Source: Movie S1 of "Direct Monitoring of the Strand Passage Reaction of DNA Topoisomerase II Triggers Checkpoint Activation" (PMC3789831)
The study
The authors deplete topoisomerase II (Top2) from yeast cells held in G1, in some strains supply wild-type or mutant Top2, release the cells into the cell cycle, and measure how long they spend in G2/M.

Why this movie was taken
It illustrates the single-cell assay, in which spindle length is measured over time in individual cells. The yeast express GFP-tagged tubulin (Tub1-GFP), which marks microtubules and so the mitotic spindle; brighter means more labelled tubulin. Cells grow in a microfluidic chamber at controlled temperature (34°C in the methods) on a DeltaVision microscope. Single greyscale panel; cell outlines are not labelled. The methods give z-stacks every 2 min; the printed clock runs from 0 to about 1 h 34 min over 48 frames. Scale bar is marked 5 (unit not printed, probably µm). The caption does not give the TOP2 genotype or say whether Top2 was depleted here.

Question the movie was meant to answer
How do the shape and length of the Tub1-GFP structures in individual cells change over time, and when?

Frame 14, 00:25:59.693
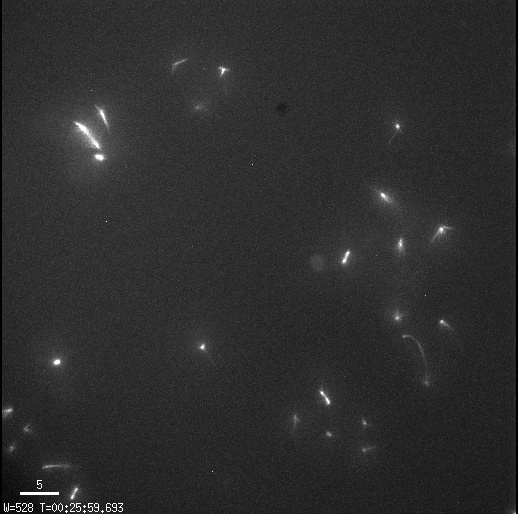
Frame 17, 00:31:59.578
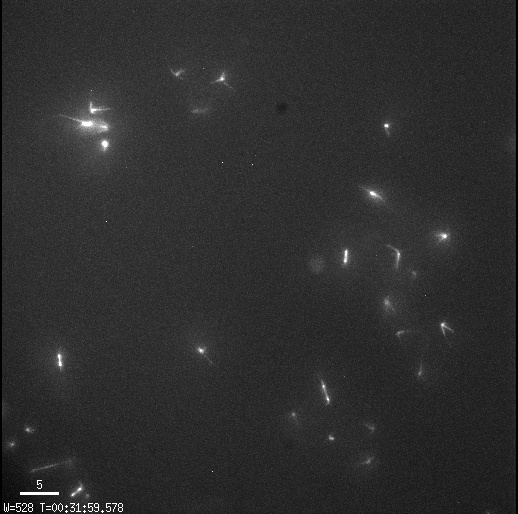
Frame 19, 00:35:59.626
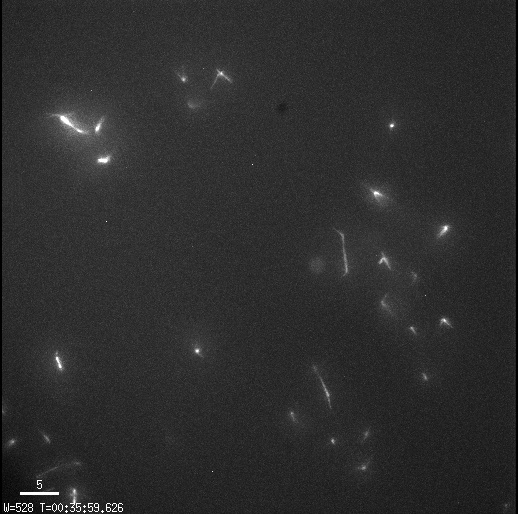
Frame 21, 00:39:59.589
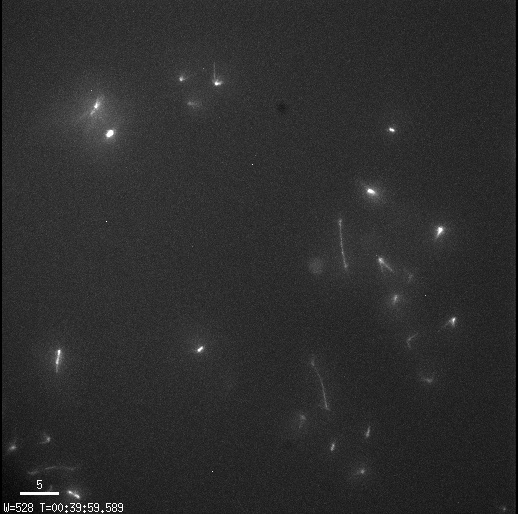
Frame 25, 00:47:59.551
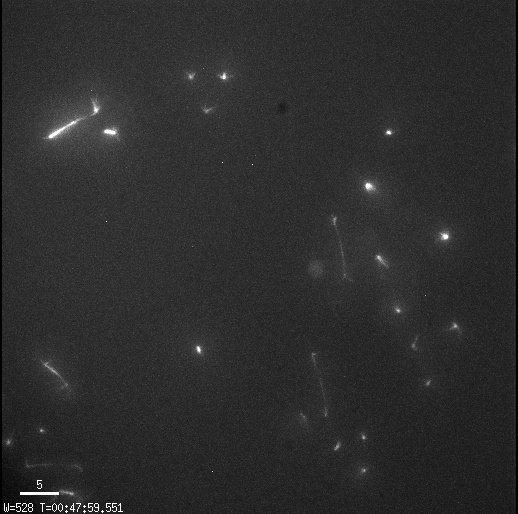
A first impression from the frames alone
Sister SPBs move back toward each other after mitotic exit, to roughly 4 µm in the earlier cells. Seen: after the midzone breaks, paired arrays do not stay where anaphase left them. Rough readings off the contact sheets, taking the scale as µm: fan-ended pair about 9.5 µm apart near minute 24, under 7 by minute 48, about 4 by minute 72, then steady. Kinked pair about 7 to 5 to 4 µm. Third pair about 5.5 to 3-3.5 µm. Right-of-centre pair about 7 µm at minute 64 to about 4 by minute 94. The left and lower-central pairs, which exited last, are also closing. The notes follow arm dynamics and bar formation but not this return. Established: after exit nuclei leave the cell ends, and in G1 cytoplasmic microtubules can point the SPB at the next bud site, which in axially budding haploids lies beside the last division site. Inference: this is a post-mitotic recentring or reorientation phase lasting about 30-50 min, possibly turning both SPBs toward the old neck. Its timing could serve as a G1 landmark in the same assay.

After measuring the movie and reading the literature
Sister spindle poles draw together after division
In all six dividing yeast cells followed, the two spindle poles moved closer together after the spindle broke down, from about 8 to about 5 micrometres apart and mostly within 20 minutes, probably because nuclei, at least those in the mother cells, move back from the cell ends.

First, what could not be tested: Movie S1 is two-dimensional, has no cell outlines, and comes with no mutants, so 3D distance, movement inside the cell and the driving force are untested there.

At the end of anaphase the long spindle has pushed its two poles far apart. The first reader noticed that they do not stay there, and that is correct in 6 of 6 named pairs: 9.0 to 4.2, 6.6 to 4.5, 6.3 to 4.4, 7.7 to 5.6, 8.4 to 6.7 and 8.3 to 5.2 µm. Aligned to spindle breakdown, the mean falls from about 8 to 5.0 µm by 18-20 min and then stays level. It is mostly a 20 min event, not 30-50; the fan pair has a slow tail and the left pair closes late. Of 18 non-sister neighbour pairs, 15 shorten by less than 20% or widen, but 3 close by more, and cells drift and rotate. Some of the closing is thus whole-cell movement. The closing is also uneven: in the third pair one pole does all of it.

Movie S2, another strain with nuclear Mad2-GFP, shows nuclei and cytoplasmic haze together. In 2 of 2 divisions measured, sister nuclei go from about 30 to 15 px while the outline hardly changes, and the mother nucleus leaves its distal edge (7.5 to 14.6 and 8.1 to 16.0 px). The bud nucleus moves weakly or transiently, and in one cell the distance rebounded to 22.6 and 23.6 px. In Fig. 12B, one cell, the mother nucleus goes from the far end to the cell centre between 32:30 and 37:30, while the bud nucleus is near the bud centre throughout and the bud later swings. Return of the mother nucleus is therefore seen in three cells; return of both is not established. Carrying this over to the poles of Movie S1 is inference.

Active turning of both poles to the old neck is not supported: microtubule signal does not keep favouring the sister side, and the next spindle in kink_u lies 45-88 degrees off the sister line. Both tests are weak. Strains are MATa, so axial budding is expected.

The passages and figures I opened measure spindles only to anaphase and use Movie S2 for Mad2 foci; Figs 1, 2, 4-11 and S1-S10 were not opened. The nearest paper opened reports poles moving after breakdown without relation to the cell axis, in Ogataea. What remains is a measured, directed closing in S. cerevisiae, probably ordinary biology, though that last judgement rests on memory. Modest interest.

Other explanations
The rivals can act together; figures are chances of being the main cause unless stated.
1) Whole cells hinge or are pushed together, about 15%. For: axis rotation to about 30 degrees, disc drift, 3 of 18 non-sister pairs closing, the bud swinging in Fig. 12B. Against: in Movie S2 outline length hardly changes while nuclear distance halves (2 of 2); 15 of 18 neighbour pairs do not close this way. Not excluded in Movie S1, which has no outlines.
2) Active turning of both poles to the old neck for axial budding, about 15% as a contributor. For: strains are MATa (Table S2), where axial budding is expected; the cell L mother nucleus ends 19 px from its distal edge. Against: the early toward-sister excess of microtubule signal fades or reverses in fan_u, kink_u and left_u (confounded by haze); kink_u's next short spindle lies 2-40 degrees from the line to nb_tr but 45-88 from the line to its sister, and fan_u's is scattered, 26-80. Weak tests: axial buds need not lie on the sister axis. Fig. 12B's mother nucleus stops near the cell centre, not at the neck.
3) Tilt or z drift shortening the projection, about 5%. For: left_l and lc_u defocus. Against: same sign and similar timing in 6 of 6. Untestable without z.
4) Tracking or identity error, about 5%. The fan pair passes a faint third spot near (413,275) in frames 15-24 and was linked by hand. The other five pairs shorten without it.
5) Top2 or strain effect: untestable, as the genotype is not stated.

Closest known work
Nearest opened: PMC5626484. In Ogataea polymorpha, 'After spindle breakdown, the SPB moved vigorously with no relationship to the polarity axis'. Same stage, also time-lapse of poles; differs in species and in having no directed return. What is left: a measured, directed closing of sister poles in S. cerevisiae, 6 of 6 pairs, with a time course.
PMC3789831 (source, opened): Fig. 12B and Movie S2 picture the mother nucleus returning, unmeasured.
PMC4887205 (opened): GFP-tubulin imaging of spindle breakdown in S. cerevisiae; passages read use breakdown as an exit marker only.
PMC2222239 (opened): time-lapse of yeast nuclei through mitotic exit; passages read give no distances between nuclei.
PMC4450052, PMC1459270, PMC5981266, PMC10437821 (opened): passages read do not describe the return.
PMC3983083 (abstract only): astral microtubules, Kar9 and dynein in spindle positioning.
From memory, untested: 1990s live imaging of budding yeast probably already describes nuclei leaving the cell ends after spindle disassembly; the ten searches did not return those papers.

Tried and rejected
Fully automatic linking failed for the fan pair (jump to a neighbour), replaced by hand-checked picks. Cell edges from haze in Movie S1 were swamped by pole glow. Toward-sister microtubule bias: early excess, equally expected from one-sided haze, later lost or reversed. Next-spindle axis: not aligned with the sister in kink_u, scattered in fan_u. Per-cell exponential fits too noisy (3.9-38 min). My earlier wording that both nuclei sit at far ends in Fig. 12B was wrong on rechecking a check: only the mother nucleus does. Ten literature searches found no open paper measuring this in S. cerevisiae.

